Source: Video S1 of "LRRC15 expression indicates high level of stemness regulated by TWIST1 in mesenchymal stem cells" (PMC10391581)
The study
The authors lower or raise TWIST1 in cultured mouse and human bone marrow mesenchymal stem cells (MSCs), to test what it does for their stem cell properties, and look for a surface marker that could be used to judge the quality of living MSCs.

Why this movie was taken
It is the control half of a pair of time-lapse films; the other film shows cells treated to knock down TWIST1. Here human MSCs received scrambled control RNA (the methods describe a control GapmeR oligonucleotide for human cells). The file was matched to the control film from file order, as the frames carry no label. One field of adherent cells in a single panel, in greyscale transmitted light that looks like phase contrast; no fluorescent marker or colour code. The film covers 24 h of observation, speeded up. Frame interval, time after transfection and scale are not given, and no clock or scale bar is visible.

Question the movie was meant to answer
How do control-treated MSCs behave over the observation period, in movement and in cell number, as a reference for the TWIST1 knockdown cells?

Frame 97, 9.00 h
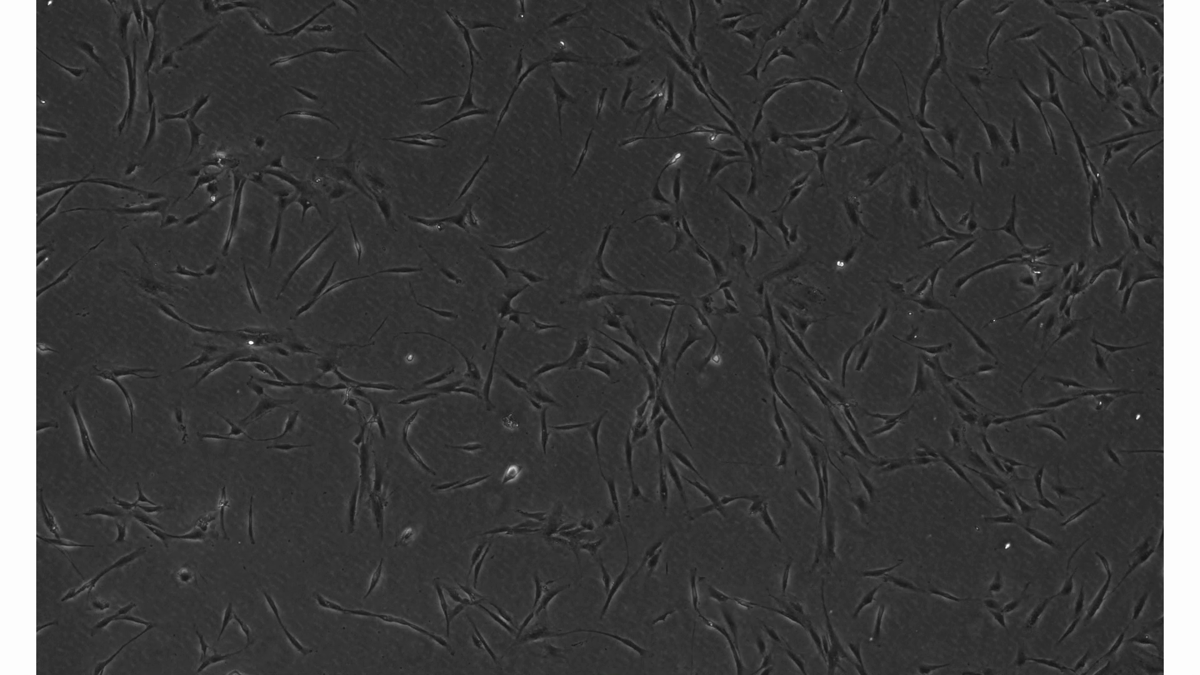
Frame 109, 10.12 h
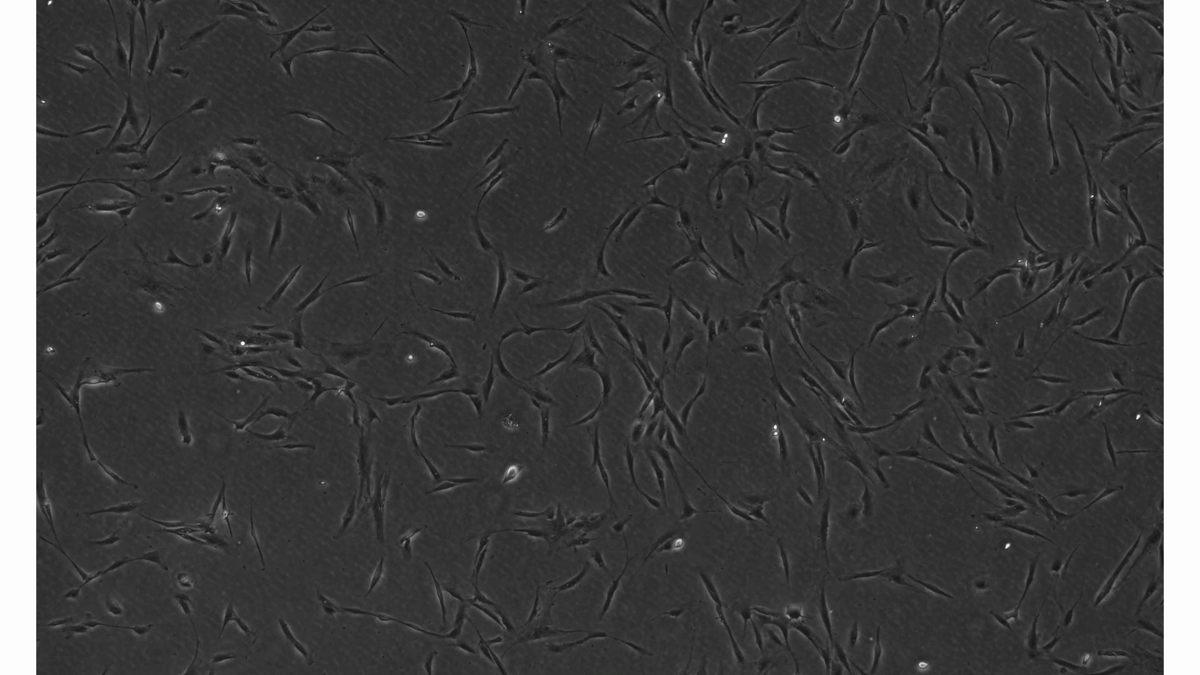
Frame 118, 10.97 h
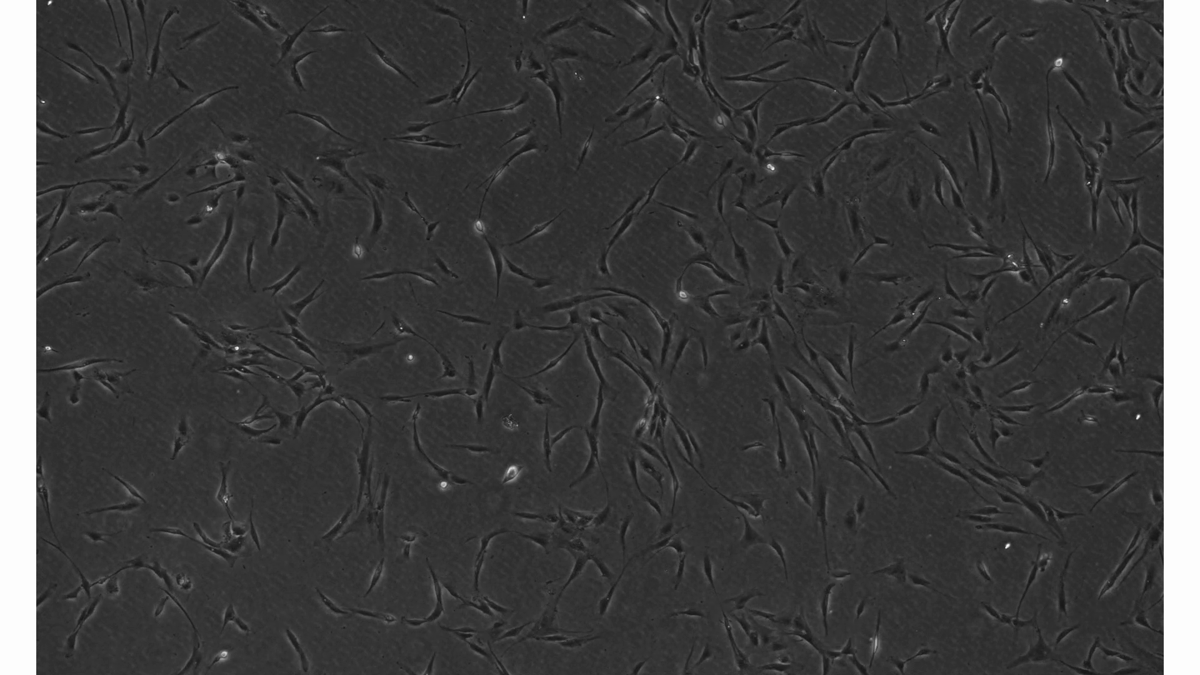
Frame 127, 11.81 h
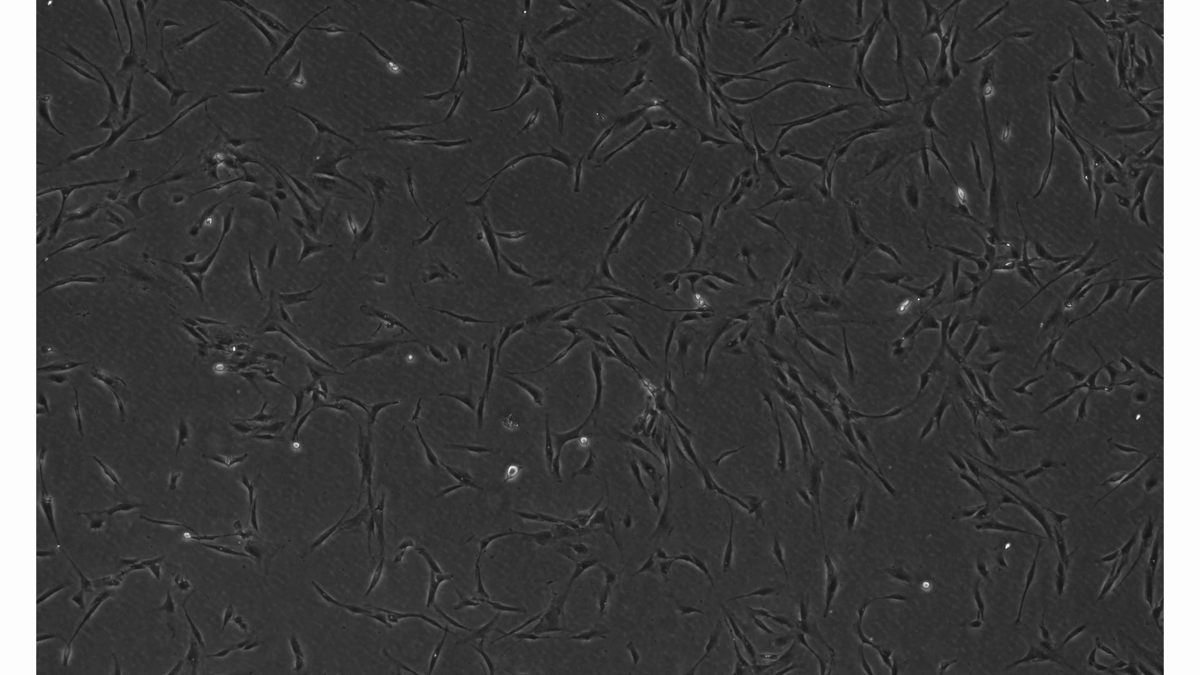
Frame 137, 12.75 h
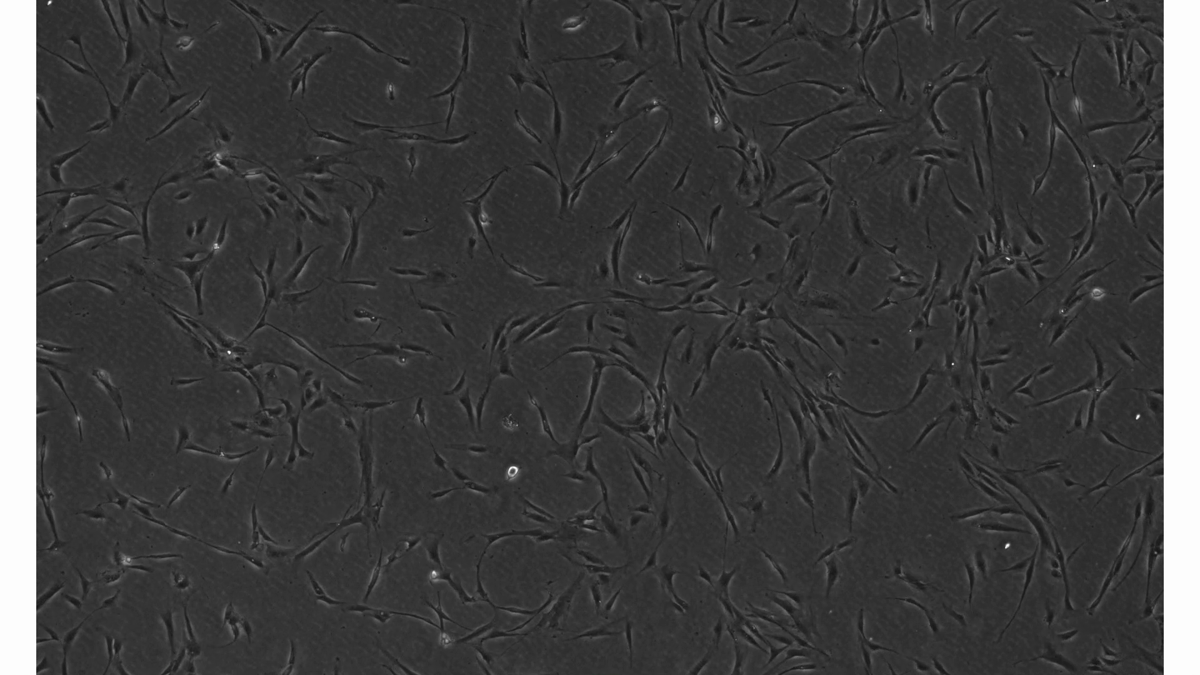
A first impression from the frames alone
A star-shaped hub of converging strands holds its place for about 16 h while its cells turn over. Seen: spindles radiate from one point at 8.16 h, when a phase-bright cell sits there. A similar node stands close to the same place at 13.97, 14.81, 17.81, 21.56 and 24.00 h, shifted only slightly. Most links elsewhere last minutes to hours, and the notes do not describe this node. Inference: something local may outlive the individual contacts, such as an anchored broad cell, deposited matrix, or a pinned defect in cell alignment that organises the later streams. The contact sheets skip frames, so continuity between them is assumed.

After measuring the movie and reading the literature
Star-shaped cell hub forms, then breaks up
In one film, crawling stem cells met at one star-like spot for several hours, but the star then opened into parallel streams and a separate meeting point formed beside it, and other spots in the same film lasted at least as long, so nothing special needs to hold it in place.

Spindle-shaped stem cells crawl, meet and line up as this culture fills. The first reader saw one place where strands seem to meet at six widely spaced times and proposed that something local outlives the cells. The test concerns one hub in one film.

The claim of one hub lasting 16 h fails. After about frame 175 the star becomes parallel strands, with a Y above the old centre. The node at frames 224 to 257 lies about one cell length to the right, and no track joins the two.

The convergence is real for part of the time. Strands meet near x 768, y 308 from about 10 to 16 h, with a sharp star at frame 161 that ranks first in the field, so the score finds what the eye sees. The stage is steady. The hub's image changes as fast as the rest of the field, so cells probably turn over, though they were not followed one by one.

Its lifetime is not special here. At the loosest threshold it lasts 9.75 h: long, in the top 1% of 749 tracks, yet 3 others last longer. The opposite arrangement, cells wrapped around a point, reaches that age in 6 of 684 tracks. A stricter score that needs strands from many sides gives the hub 4.5 h or less, and 17 of 836 tracks outlast it. One to three percent of positions match it at six times like the reader's, which is expected when one site is picked from a whole field. Against this reading, the stricter score at the old point fades late without vanishing, and the sparse knockdown film has almost no match. No simulated field was run, so chance is inferred.

One thing does stay. A broad granular cell drifts in before the tight star forms, then remains at its right flank for about 14 h. It could be an anchor, but leaving out its sector does not weaken the score, and convergence is not significantly tied to stationary material. Four of 8 stationary sites have strong convergence nearby and four do not. Cause is untested.

The source paper uses the film for motility and growth only. Still patterns with moving cells, dependent on secreted matrix, are known in confluent myoblasts. Verdict: a temporary, ordinary convergence. A next test would label slow flat cells and ask, over many fields, whether nodes form at their edges.

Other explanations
(a) A slow, broad, granular cell pins the strands: about 15-20%. Tests first: its key tests came out against or not significant. Leaving out the sector holding this cell does not weaken the hub score (0.199 with, 0.217 without). Top-15 convergence sites are not significantly nearer stationary material (p=0.09; mirror p=0.24; knockdown p=0.73). Removal of the cell cannot be done in a film. Seen: it drifts in from the right (frames 1-66), spreads by frame 70-80, and its centre stays within (800-854, 285-306) from frame 70 to 224, about 14 h, read by eye. Its patch self-correlation is 0.40 at 3 h and 0.22 at 9 h, field 0.13 and 0.09. From about frame 168 its left end stays near (790-803, 313), close to the later node. It lies 35-60 px from the core. Of 8 stationary sites viewed, 4 have a nearby convergence above the 80th percentile of the field (including this one, 91st; (852,205), 96th; (376,580), 98th) and 4 do not (36th-79th): suggestive at most.
(b) Deposited matrix pins an alignment defect: about 5-10%. Known in confluent myoblasts; needs matrix staining, not possible here; the field is not confluent and the node shifts.
(c) Stage drift, repeated or spliced frames: rejected.

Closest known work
Nearest, passages read: PMC10019763. In confluent C2C12 myoblasts some comet-shaped alignment defects stay still for about 15 h, depending on secreted matrix, while cells move along them. Same: an arrangement that outlasts the cells' positions. Differs: confluent sheets, counted defects, matrix stained; here a sub-confluent MSC field and a hub that breaks up. PMC13594122 (passages read): matrix-stabilised defects keep position for 12-16 h or more in primary myoblasts; same differences. PMC10372565 (passages read): fibroblasts on ridges that impose +1 and -1 defects; not spontaneous. PMC12523980 (passages read): senescent human MSCs are about three times larger and slower, like the flat cell, nothing on neighbours. PMC11538215 (title and opening only): migration separates senescent from presenescent MSCs. Left as new: only the untested idea of one slow broad cell beside re-forming nodes; not found in the searches made.

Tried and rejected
A check returned no output; a check repeated it at every fourth frame, so tracks have 22-min sampling. Drift and repeated frames: rejected. Longevity beyond the rest of the field: not supported with the simple score or the many-direction score. The simple score also counts a chain or a crossing of cells, hence the second score. Flat cell as source of the score: rejected. Convergence linked to stationary material: not significant. None of 25 sites with a score of 0.2 or more at frame 89 keeps 0.19 nearby at all six times; the hub itself fails this too (0.167 at the last). Not done: cell-by-cell tracking, simulated fields, a replicate control.

